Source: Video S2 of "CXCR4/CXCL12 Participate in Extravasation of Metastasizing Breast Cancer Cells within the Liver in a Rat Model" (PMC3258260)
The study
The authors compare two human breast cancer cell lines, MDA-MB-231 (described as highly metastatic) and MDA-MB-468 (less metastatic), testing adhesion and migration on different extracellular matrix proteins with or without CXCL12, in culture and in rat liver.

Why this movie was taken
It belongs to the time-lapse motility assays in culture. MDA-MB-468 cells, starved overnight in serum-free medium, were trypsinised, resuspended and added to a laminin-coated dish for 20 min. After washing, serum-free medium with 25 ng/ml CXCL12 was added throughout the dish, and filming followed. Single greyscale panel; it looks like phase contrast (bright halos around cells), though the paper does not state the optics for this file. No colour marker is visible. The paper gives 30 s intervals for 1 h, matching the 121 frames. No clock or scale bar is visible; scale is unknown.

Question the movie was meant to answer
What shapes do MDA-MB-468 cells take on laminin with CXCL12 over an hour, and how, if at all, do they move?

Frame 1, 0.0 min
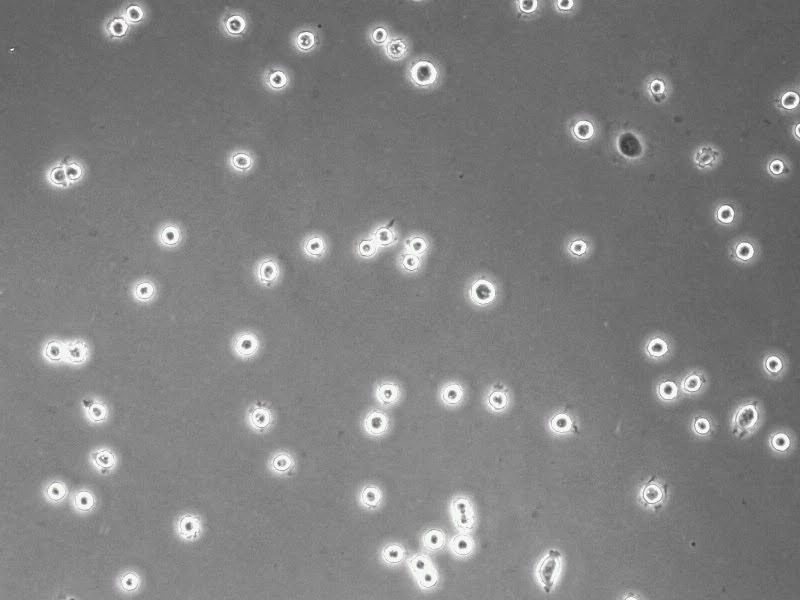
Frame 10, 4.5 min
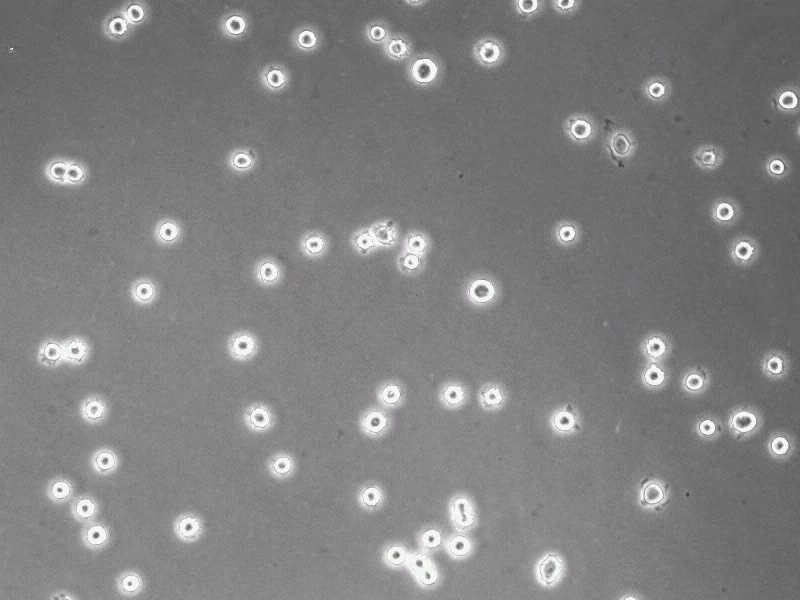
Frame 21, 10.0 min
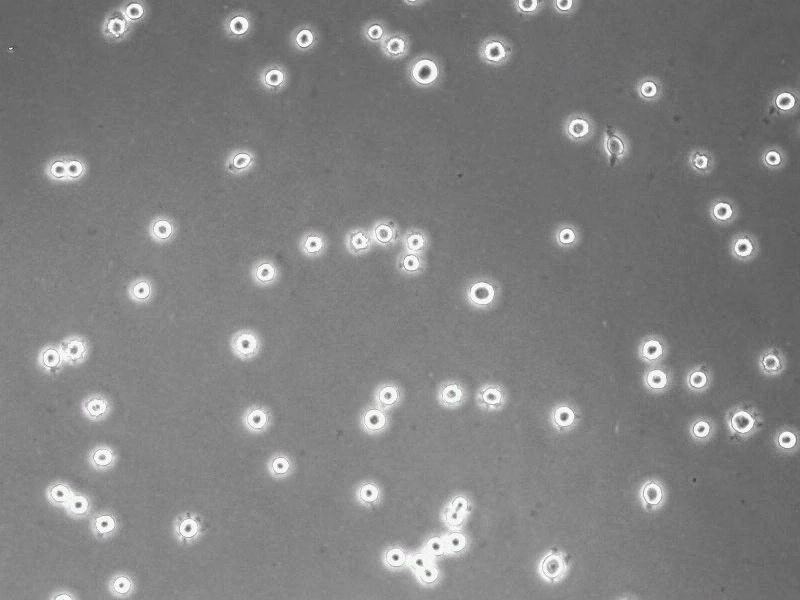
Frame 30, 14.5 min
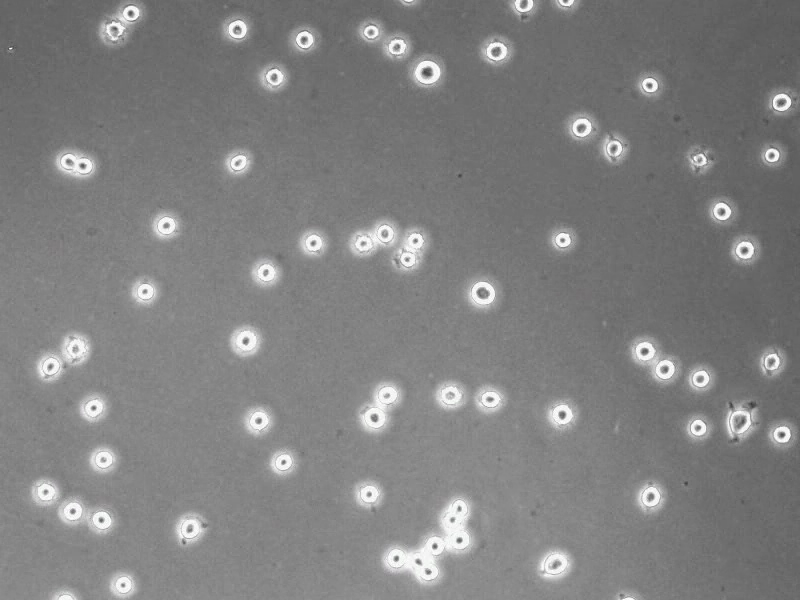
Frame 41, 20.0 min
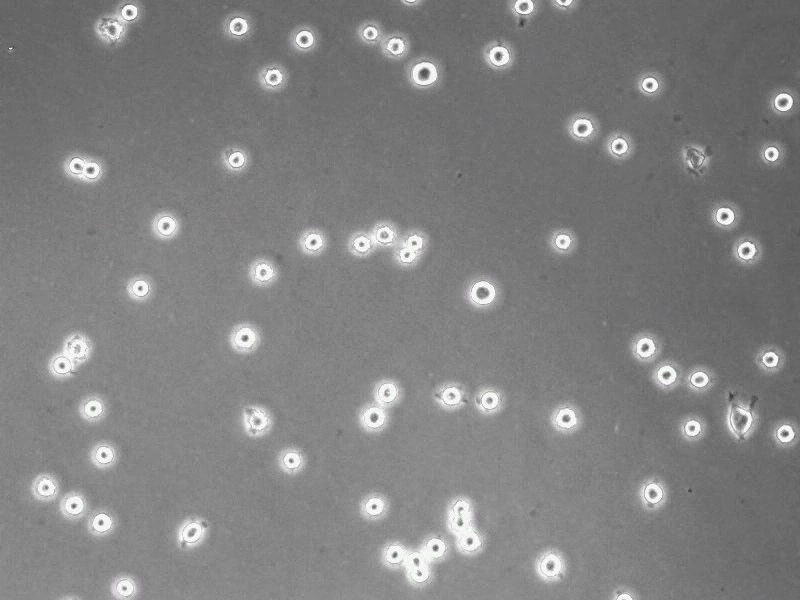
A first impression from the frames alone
Protrusion switches on and off in long episodes within single cells. Frames: the isolated cell has coarse dark projections at 0-5 min, is nearly smooth around 8.5-15 min, has a crenulated margin around 27-34 min, is smooth again around 39-42 min, and is ragged once more from about 48 min. The right member of the central pair is ragged early, quieter in mid-movie, ragged again around 32-46 min, smoother, then protrusive at 60 min. The far-left pair also goes through ragged and smoother phases. Individual projections turn over within minutes, but these active states last far longer, although the medium is nominally constant. Inference: this could be a slow excitable or contractility cycle (Rac/Rho, calcium), or receptor desensitisation and recovery. It could also be random switching. The cells do not look synchronised, which argues against a shared cause such as focus drift or a medium disturbance.

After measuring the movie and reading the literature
Round cancer cells protrude in irregular bouts
In an hour-long film of rounded breast cancer cells on laminin, 10 of 25 isolated cells put out short protrusions in two or more separate bouts; the bouts are irregular and no longer than local protrusions can explain, but in about 4 of 13 testable cells opposite sides of the cell tend to be active together.

The main test of the reader's strongest claim came out against it. Bouts were not longer than expected from local projections in any of 14 active cells, when the four sides of each cell were shuffled against each other in time. In most cells total activity fades in about 3 min, like the pattern of projections itself. Long-lived on/off states are therefore not shown. There is no CXCL12-free movie and no signalling reporter, so no cause can be tested.

What is seen is simpler. MDA-MB-468 cells on laminin stay mostly round, and short dark projections appear at the margin, vanish and return. Of 25 isolated cells, 14 become clearly ragged; 10 of these have two or more bouts, or 7 if the bout already under way at the start is left out. Of 11 quiet cells, at most one does. Completed bouts last 6 min in the median and gaps 9.5 min. The cell best matching the reader's times is ragged at 0-7, 27-38 and 48-52 min; the right member of the central pair switches too; the far-left pair shows one broad rise. Coarse projections are not a focus effect, since neighbours are smooth in the same frames. Fine late scalloping may be, since sharpness falls.

One sign of a cell-wide factor remains. Opposite sides of a cell tend to be active together: r=0.15 in 13 testable cells after removing what other cells do, against -0.02 in seven quiet cells. Single cells pass correction in 4 of 13, but only 1 of 13 on raw data. Simulation gives 0.02 without a cell-wide state and 0.36 with one. The reader's best-matching cell shows none. Choosing active cells by peak raggedness, and cell elongation, may contribute.

Cells are not fully independent: 19 of 25 calm down in the opening minutes, perhaps after washing or chemokine addition. No rhythm passes a noise test.

I infer repeated, aborted spreading by poorly gripping cells. The paper fits this: adhesion of this line to laminin is near zero (Figure 1f), its active Rho, Rac and Cdc42 are faint there in bulk (Figure 5d), and it reports only short filopodia, with ruffle counts as data not shown. Figure 3 plots path length only. Bouts are not reported. The nearest paper opened, on zebrafish progenitors, already shows irregular minute-scale switching of protrusive state; excitable actin models can give local bursts. What is left as new is this cell type and setting, at modest interest.

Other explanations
1. Purely local, independent projections of about 3 min. FOR: bout length test 0 of 14; cells 4, 8, 18, 26 show no coordination or excess silence. AGAINST: group coordination p<0.005; cells 7, 17, 25. About 0.3 as the whole story.
2. Selection or shape effect: active cells were chosen by peak roughness, which may favour coincident sides, and elongation darkens both poles at once. FOR: effect weakens when 34, 17, 7 and 30 are dropped (r=0.09, p=0.02); quiet cells are not a matched control. AGAINST: cell 25 is mostly round, and the effect survives without 34 and 17. About 0.2 for the coordination result.
3. Focus, drift or compression. FOR: Laplacian variance falls 178 to 132, late fine scalloping of halos, weak synchrony. AGAINST: quiet neighbours in the same frames, cross-cell quadrant r=0.02, result holds with other cells regressed out, drift under 2.5 px. About 0.05 for coarse bouts; may explain some fine 'crenulation'.
4. Shared response to washing, CXCL12 addition or cooling. FOR: early decline in 19 of 25. Later bouts fall at different times. About 0.6 for the first phase, 0.1 later; no unstimulated movie.
5. Regular calcium/Rho oscillator: about 0.05 (p=0.08 in the best of six).
6. CXCR4 desensitisation and recovery: no readout; about 0.05.

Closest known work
Nearest: PMC5010735 (passages opened). Zebrafish mesendoderm progenitors alternate runs (actin-rich protrusions, mean 5 min) and tumbles (more blebbing, 3.1 min) with exponential dwell times. Same: irregular minute-scale changes of protrusive activity in single cells. Differs: migrating cells in vivo, switching protrusion type. Left as new: only the case, near-stationary rounded MDA-MB-468 cells on laminin, with partial side-to-side coordination in a minority.
PMC8260996 (passages opened): germ cells alternate polar and apolar phases (protrusions all round), with or without Cxcl12a. Differs: embryo, directed migration.
PMC3914813 (passages opened): excitable actin model of transient lamellipodia, 30 s to many minutes, irregular intervals; a sufficient local mechanism, not rounded cells.
PMC11378911 (abstract only): excitable Rho in endothelial and other cells; not opened.
Seven searches (33 among them) of titles and abstracts surfaced no paper on bouts in MDA-MB-468.

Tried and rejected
Came out against: longer-than-local bouts (0 of 14); longer decay time; periodicity; strict asynchrony; on raw data only 1 of 13 cells survives BH correction; cell 26, the reader's best match, shows no coordination. Not an explanation: keyframes, drift. About 57% of log-roughness variance is between cells. Could not be run: no CXCL12-free movie, no CXCR4 block, no calcium or Rho reporter, no longer film. Limits: pairs cannot be scored cell by cell; 60 min is short; one movie; circular shifts assume no slow trend; surrogate bouts can merge across shuffled quadrants, so the bout-length test is conservative. Area measures in Video S1 were too crude for bouts in spread cells.

